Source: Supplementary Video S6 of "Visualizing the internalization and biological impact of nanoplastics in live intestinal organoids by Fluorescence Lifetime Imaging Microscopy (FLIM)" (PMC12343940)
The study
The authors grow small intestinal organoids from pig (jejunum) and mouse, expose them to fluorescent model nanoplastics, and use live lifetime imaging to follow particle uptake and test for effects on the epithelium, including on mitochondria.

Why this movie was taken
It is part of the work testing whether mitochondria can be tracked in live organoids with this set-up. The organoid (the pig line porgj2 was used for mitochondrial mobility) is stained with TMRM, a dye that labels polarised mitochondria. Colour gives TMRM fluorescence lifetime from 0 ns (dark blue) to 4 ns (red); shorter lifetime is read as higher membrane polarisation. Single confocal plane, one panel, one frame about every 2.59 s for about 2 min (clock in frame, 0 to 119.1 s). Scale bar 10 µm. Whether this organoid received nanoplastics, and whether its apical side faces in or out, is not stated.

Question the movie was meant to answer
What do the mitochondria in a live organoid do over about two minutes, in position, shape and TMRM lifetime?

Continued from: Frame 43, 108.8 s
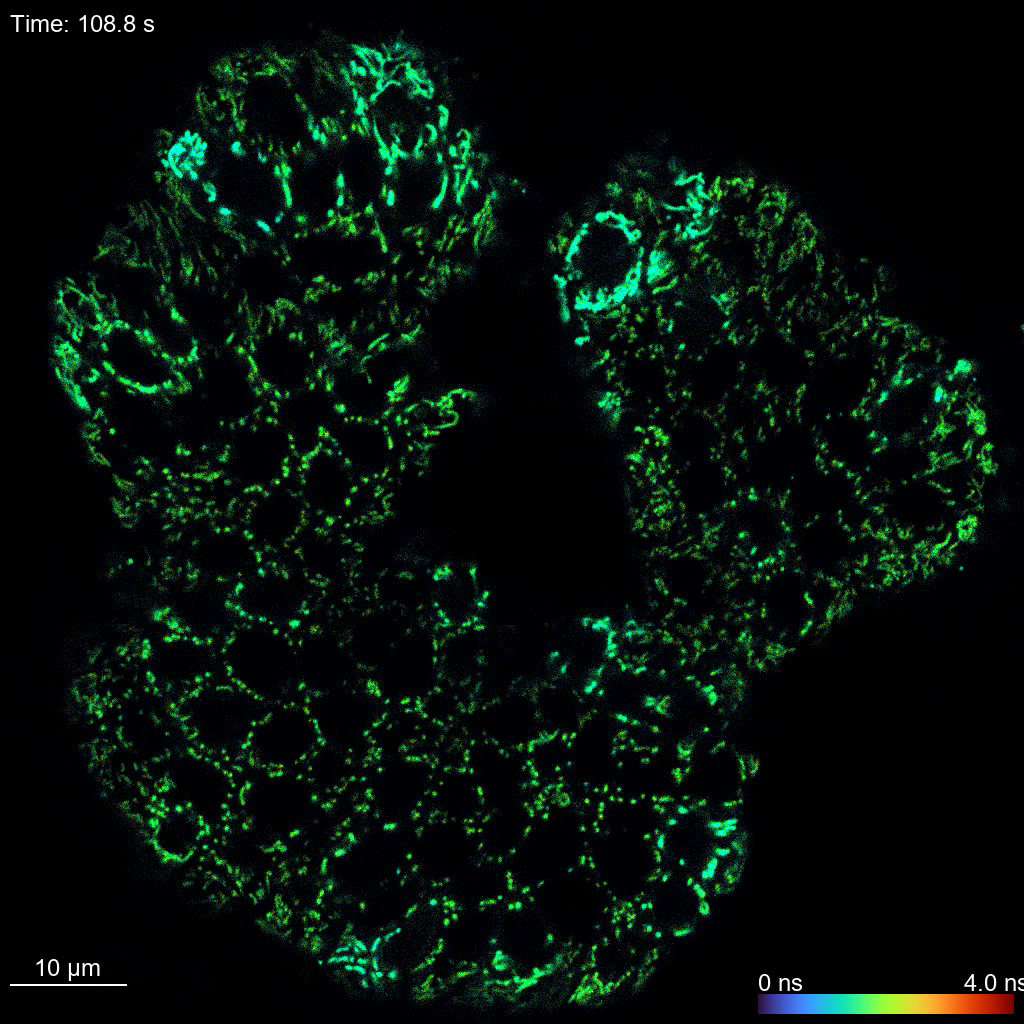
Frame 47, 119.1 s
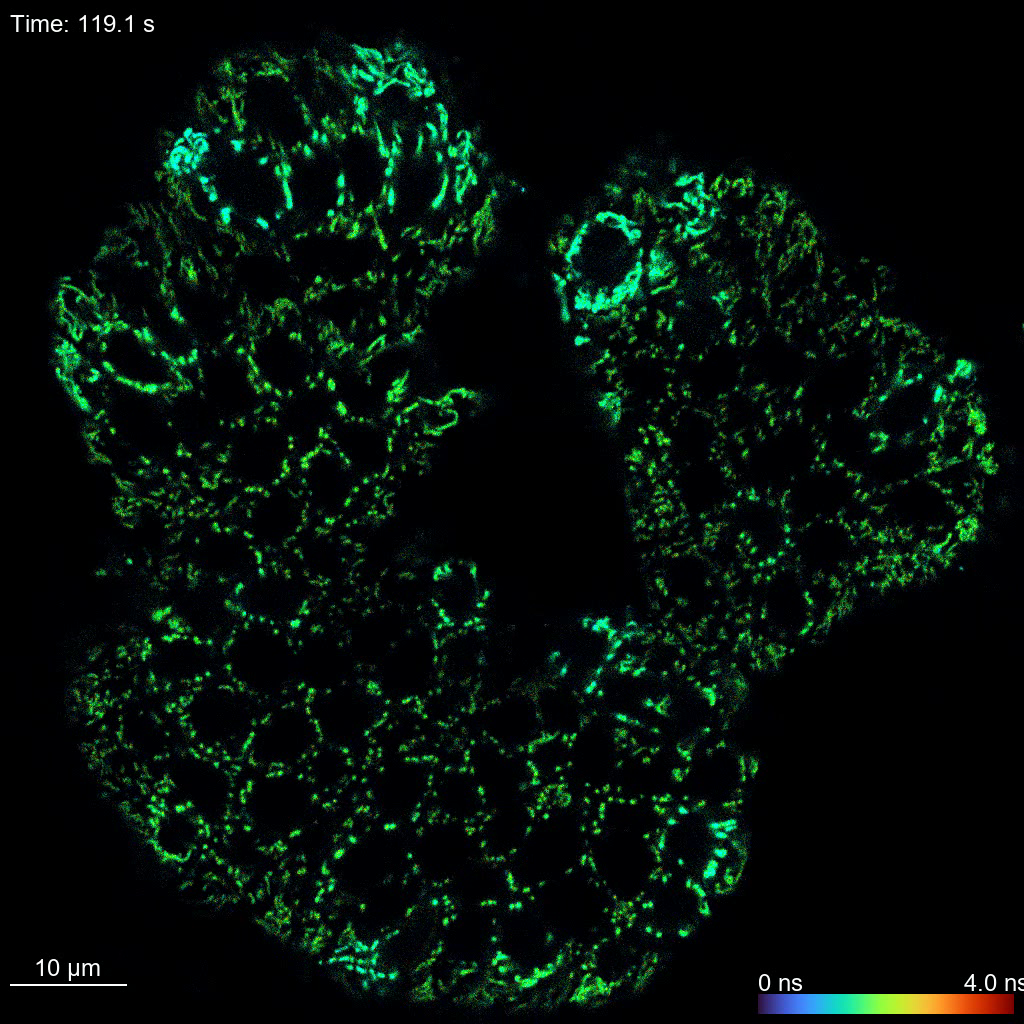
The short-lifetime upper-lobe cell again extends its mitochondria along the side of the same dark space. The few separate bodies there form a beaded row by about 111–114 s, reaching from the cluster toward the inner edge, while the compact rosette opens into distinct loops. The longer-lifetime rod on the opposite border, probably the adjoining cell's, largely holds its place. Sliding along microtubules or tilting into focus could rebuild the row; its persistent gaps give no evidence of fusion.

At the lobe's outer edge, the nearly complete ring proves transient: its lower arc is lost and short upright rods occupy that region, while the arch above remains. On the shoulder, the small marginal loop opens into a longer, bent filament, but the strands beside the elongated space persist.

Over two minutes, mitochondria thus rearrange locally and often reversibly while their cells creep by less than half a micrometre. One change is more directional: the upper-lobe cell ends with its mitochondria concentrated in a cluster about twice as bright, over the same area, as at the start. The cell beside the cleft keeps its short-lifetime ring, though part of its band has dimmed, probably by leaving the plane. Mean lifetime stays at 1.56 ns, which argues against widespread depolarisation during imaging, although small potential changes could escape this view.

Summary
The organoid's epithelial cells keep their mitochondria charged through respiration, and the charge draws TMRM into the matrix. Most mitochondria have lifetimes near 1.6 ns, but scattered cells carry brighter ones near 1.35–1.4 ns, apparently more polarised. Cells and their dark spaces, mostly probable nuclei, creep by less than half a micrometre over 119 s, while mitochondria rearrange around them, typically by about a micrometre, with filaments several micrometres long appearing and breaking up.

In one short-lifetime upper-lobe cell, mitochondria cluster by 8 s and loosen into a chain from 20 s. A curved filament about 4 µm long forms by 39 s and parts at its bend by 44 s; the remaining rod gives way to beads (54–62 s), which disperse by 78 s. The cluster then concentrates into a rosette (106–109 s), and a beaded row re-forms at 111–114 s. Neighbouring cells build and lose arcs and arches on their own schedules. Microtubule motors, cytoplasmic jostling and filament bending probably drive this, though tilting through the plane contributes. Polarisation shows no evident loss.

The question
The movie answers this partly. Position is clearest: mitochondria shift locally and often reversibly (0, 31.1, 62.2, 93.2 and 119.1 s), although signal at the upper-lobe cluster's outer end about doubles by 93 s as mitochondria gather there. Shape also changes: a filament forms and parts (34–44 s), a rod gives way to beads (54–62 s), a knobbly strand becomes a smooth rod (80–83 s), and a cluster becomes a looped rosette (106–119 s). However, one plane cannot separate fusion or division from alignment, overlap or tilting.

Mean lifetime stays at 1.56 ns throughout, and short-lifetime cells stay distinct from 0 to 119.1 s, arguing against widespread depolarisation; shifts within individual cells are only about 0.01–0.03 ns. In the study's untreated intensity movie (Video S4), one cell floods with diffuse TMRM within about a minute; no cell here does so. Brief changes in single mitochondria would still need tracking. Without a stated exposure or matched control, nothing here bears on nanoplastics.

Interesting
Short-lifetime mitochondria fill whole cells and stop at their borders: the upper-lobe cell reads near 1.35 ns, while the strand across its dark space, near 1.47 ns, is probably the adjoining cell's. This could mark a cell type or metabolic state. The difference is clear; its cause is uncertain, since TMRM lifetime falls with dye concentration (PMC12700901) and loading may differ. Cell-type markers, a dye-concentration series and uncoupler calibration would test it.

Mobility does not follow lifetime. The upper-lobe cell's cluster loses most of its pattern within 31 s, the equally bright ring beside the cleft keeps most of its pattern, and a rod about 3.7 µm long near the lobe's outer edge hardly moves in 119 s while mitochondria a few micrometres away are rebuilt. Some mitochondria may be anchored, perhaps to cytoskeleton or ER. I am confident of uneven mobility, but anchoring is a guess. Fast volumetric imaging with labelled microtubules and ER, plus nocodazole, would test it.

The broad lobe's interior stays punctate throughout, while the upper lobe and shoulder show filaments. Microtubules in columnar epithelia run from apex to base (PMC5356440), so filaments following them would look like dots in cells cut crosswise; shorter mitochondria or a different differentiation state are alternatives. Sectioning is the strongest explanation, since much of the lobe across the cleft is also punctate. Three-dimensional reconstruction with lineage markers would separate these, and matrix photoactivation would test whether connectivity differs.

